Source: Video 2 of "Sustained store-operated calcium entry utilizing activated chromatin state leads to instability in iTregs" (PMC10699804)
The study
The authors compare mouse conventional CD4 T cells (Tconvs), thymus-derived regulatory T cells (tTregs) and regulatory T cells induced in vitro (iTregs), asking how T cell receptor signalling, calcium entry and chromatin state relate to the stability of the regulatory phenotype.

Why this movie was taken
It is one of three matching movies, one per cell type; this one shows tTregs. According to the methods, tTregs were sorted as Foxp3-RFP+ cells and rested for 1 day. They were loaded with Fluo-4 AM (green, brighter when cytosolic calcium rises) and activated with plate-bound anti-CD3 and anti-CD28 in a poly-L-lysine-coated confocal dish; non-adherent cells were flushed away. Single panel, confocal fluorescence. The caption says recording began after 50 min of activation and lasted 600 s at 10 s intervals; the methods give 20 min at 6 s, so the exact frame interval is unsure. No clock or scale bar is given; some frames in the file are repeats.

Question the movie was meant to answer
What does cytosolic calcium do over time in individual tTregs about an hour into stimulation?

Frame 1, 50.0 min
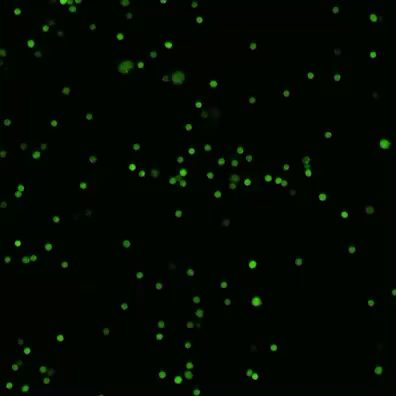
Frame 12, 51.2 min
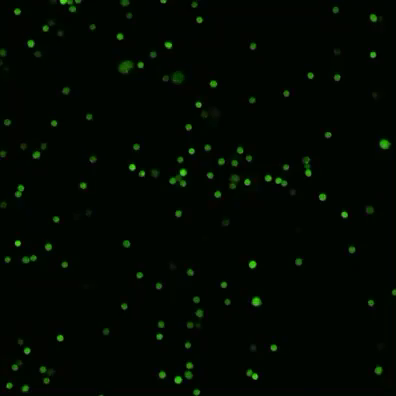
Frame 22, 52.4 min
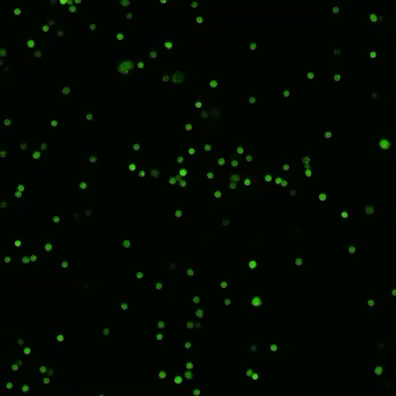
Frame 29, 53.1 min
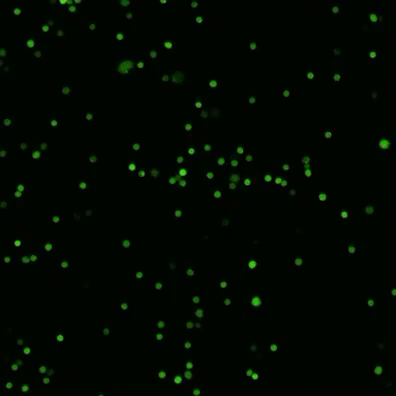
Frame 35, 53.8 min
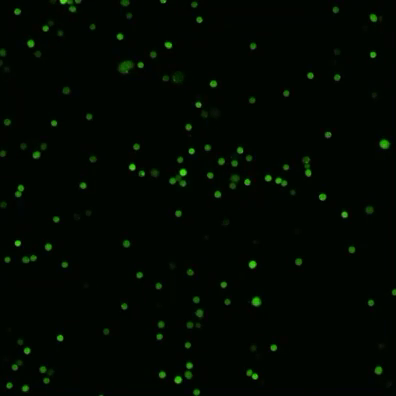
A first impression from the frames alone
TTregs about an hour into anti-CD3/CD28 show almost no calcium pulsing, while the matched Tconvs often pulse. Frames: bright, moderate and dim tTregs keep their Fluo-4 level and ranking from start to end. The notes report no rise-and-fall event among 112 interior tTregs, against 46 of 108 Tconvs and 17 of 135 iTregs under one search rule. Known: T cell calcium oscillations are unsynchronised and depend on store release, ORAI entry and clearance, and pulse frequency affects NFAT retention. Inference: tTregs may have lost the oscillatory regime through weak proximal TCR signalling, low ORAI entry or fast clearance, or they may sit on a non-oscillating plateau. The background asks this question but does not settle which applies.

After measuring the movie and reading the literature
Activated thymic Tregs show almost no calcium pulses
About an hour after stimulation, only 1 of 115 thymus-derived regulatory T cells in this movie showed a clear calcium pulse, against 65 of 107 conventional T cells filmed the same way; the source paper already reports and plots this.

What cannot be tested comes first: there is one tTreg movie, without a viability stain, calibration or a test of calcium entry. The cause of the result is therefore open here.

When T cell receptors are engaged, emptied stores open ORAI channels, and individual cells then pulse out of step for hours (established knowledge). The movie asks whether thymus-derived Tregs still pulse after 50 minutes.

They barely do. A rise-and-fall of at least 15% occurred in 1 of 115 tTregs, against 65 of 107 Tconvs and 32 of 133 iTregs. Changing the window or keeping only isolated cells leaves 1-2 tTregs. The first reader's wording is too strong on one point: levels do change slowly. By the end, 44 of 115 tTregs had dimmed by more than 10% and 8 had brightened. Pulses are missing, not all change.

The tTreg video is unusually frozen: 46% of cell-steps are pixel-identical, against 17% in Tconvs. Compression does cost pulses. Re-encoding the Tconv movie to the same frozen fraction cut pulsing cells from 64 to 25 of 107, and painted pulses in the tTreg field were found in 47 of 115 cells at the closest setting. Neither comes near 1 of 115. Changes of a few percent could be lost.

Poor cell state remains the main rival. tTregs move less than quiet Tconvs over 50 frames (0.098 against 0.24 px), but more than iTregs by two other measures, and their shapes are as stable as those of Tconvs. The motion data do not decide it.

Of the first reader's mechanisms, loss of an oscillatory regime fits Fig. 2C: tTregs fluctuate at 23 and 34 minutes and are flat at 50 and 65. Weak proximal signalling is disfavoured by similar early calcium and pCD3zeta, in another assay. Low RyR2 alone is disfavoured because iTregs have equally low Ryr2 and yet pulse. Low ORAI entry, fast clearance and a submaximal plateau cannot be separated. The authors say they found no mechanism.

The source paper states that the signal is 'suddenly lost in tTregs 40-50 min after the activation', citing these videos, and plots it. My median SD of 0.015 is close to its bar at 50 minutes. The nearest other paper opened, PMC10721146, describes resting Tregs without oscillations. Nothing in the core finding is new.

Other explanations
1. Poor cell state or a dish effect: about 15%. Test needed (viability stain, ionomycin) cannot be run. For: almost every tTreg is flat (114/115), and centroid displacement at a 50-frame lag is 0.098 px against 0.24 in 16 quiet Tconvs. Against: by other measures tTregs are not stiller than the iTregs: net displacement 0.259 against 0.199 px and 0.188 against 0.146 px from kept frame 22 on; shape correlation 0.975 against 0.967 in Tconvs; the Tconv movie has a late 0.5 px shift. Dye is retained (inference: membranes intact).
2. Weak proximal signalling or no engagement: about 5%. Against: early indo-1 rise and pCD3zeta similar to Tconvs, but by soluble crosslinking, not on this plate.
3. RyR2-dependent basal deficit alone: about 5%. For: resting Tregs lack oscillation (PMC10721146). Against: tTregs fluctuate at 23 and 34 min; iTregs have equally low Ryr2 mRNA yet 32/133 pulse.
4. Compression: about 5% as the whole cause. It lowers Tconv counts from 64 to 25/107 at a matched frozen fraction, still far above 1/115.
5. Non-oscillating plateau: about 5%, not separable without calibration. No clipping. In Tconvs fluctuation falls with brightness (rho -0.50; quiet cells 175, active 101), which fits a plateau in bright Tconvs; tTregs are quiet at 95, but gain is unknown.

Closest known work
PMC10699804 (source, opened): same cells, same movies, same claim; nothing of the core is left as new. PMC10721146 (opened, passages): resting mouse Tregs lack spontaneous Ca2+ oscillation through Foxp3 repression of RyR2; same absence of oscillation, with Fluo-4 and a ratiometric dye, but at rest, not an hour after TCR stimulation. PMC10721143: seen as abstract only. Yan 2015, Vaeth 2012, Sumpter 2008: cited in the source for weaker tTreg signals, not opened.

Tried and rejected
Compression as the whole cause; clipping and drift in the main movie; a detector blind to tTreg traces (transplant 71/115); window size and touching cells. Stillness as evidence for dead cells: measurements conflict, and single-step stillness is largely reproduced by re-encoding.

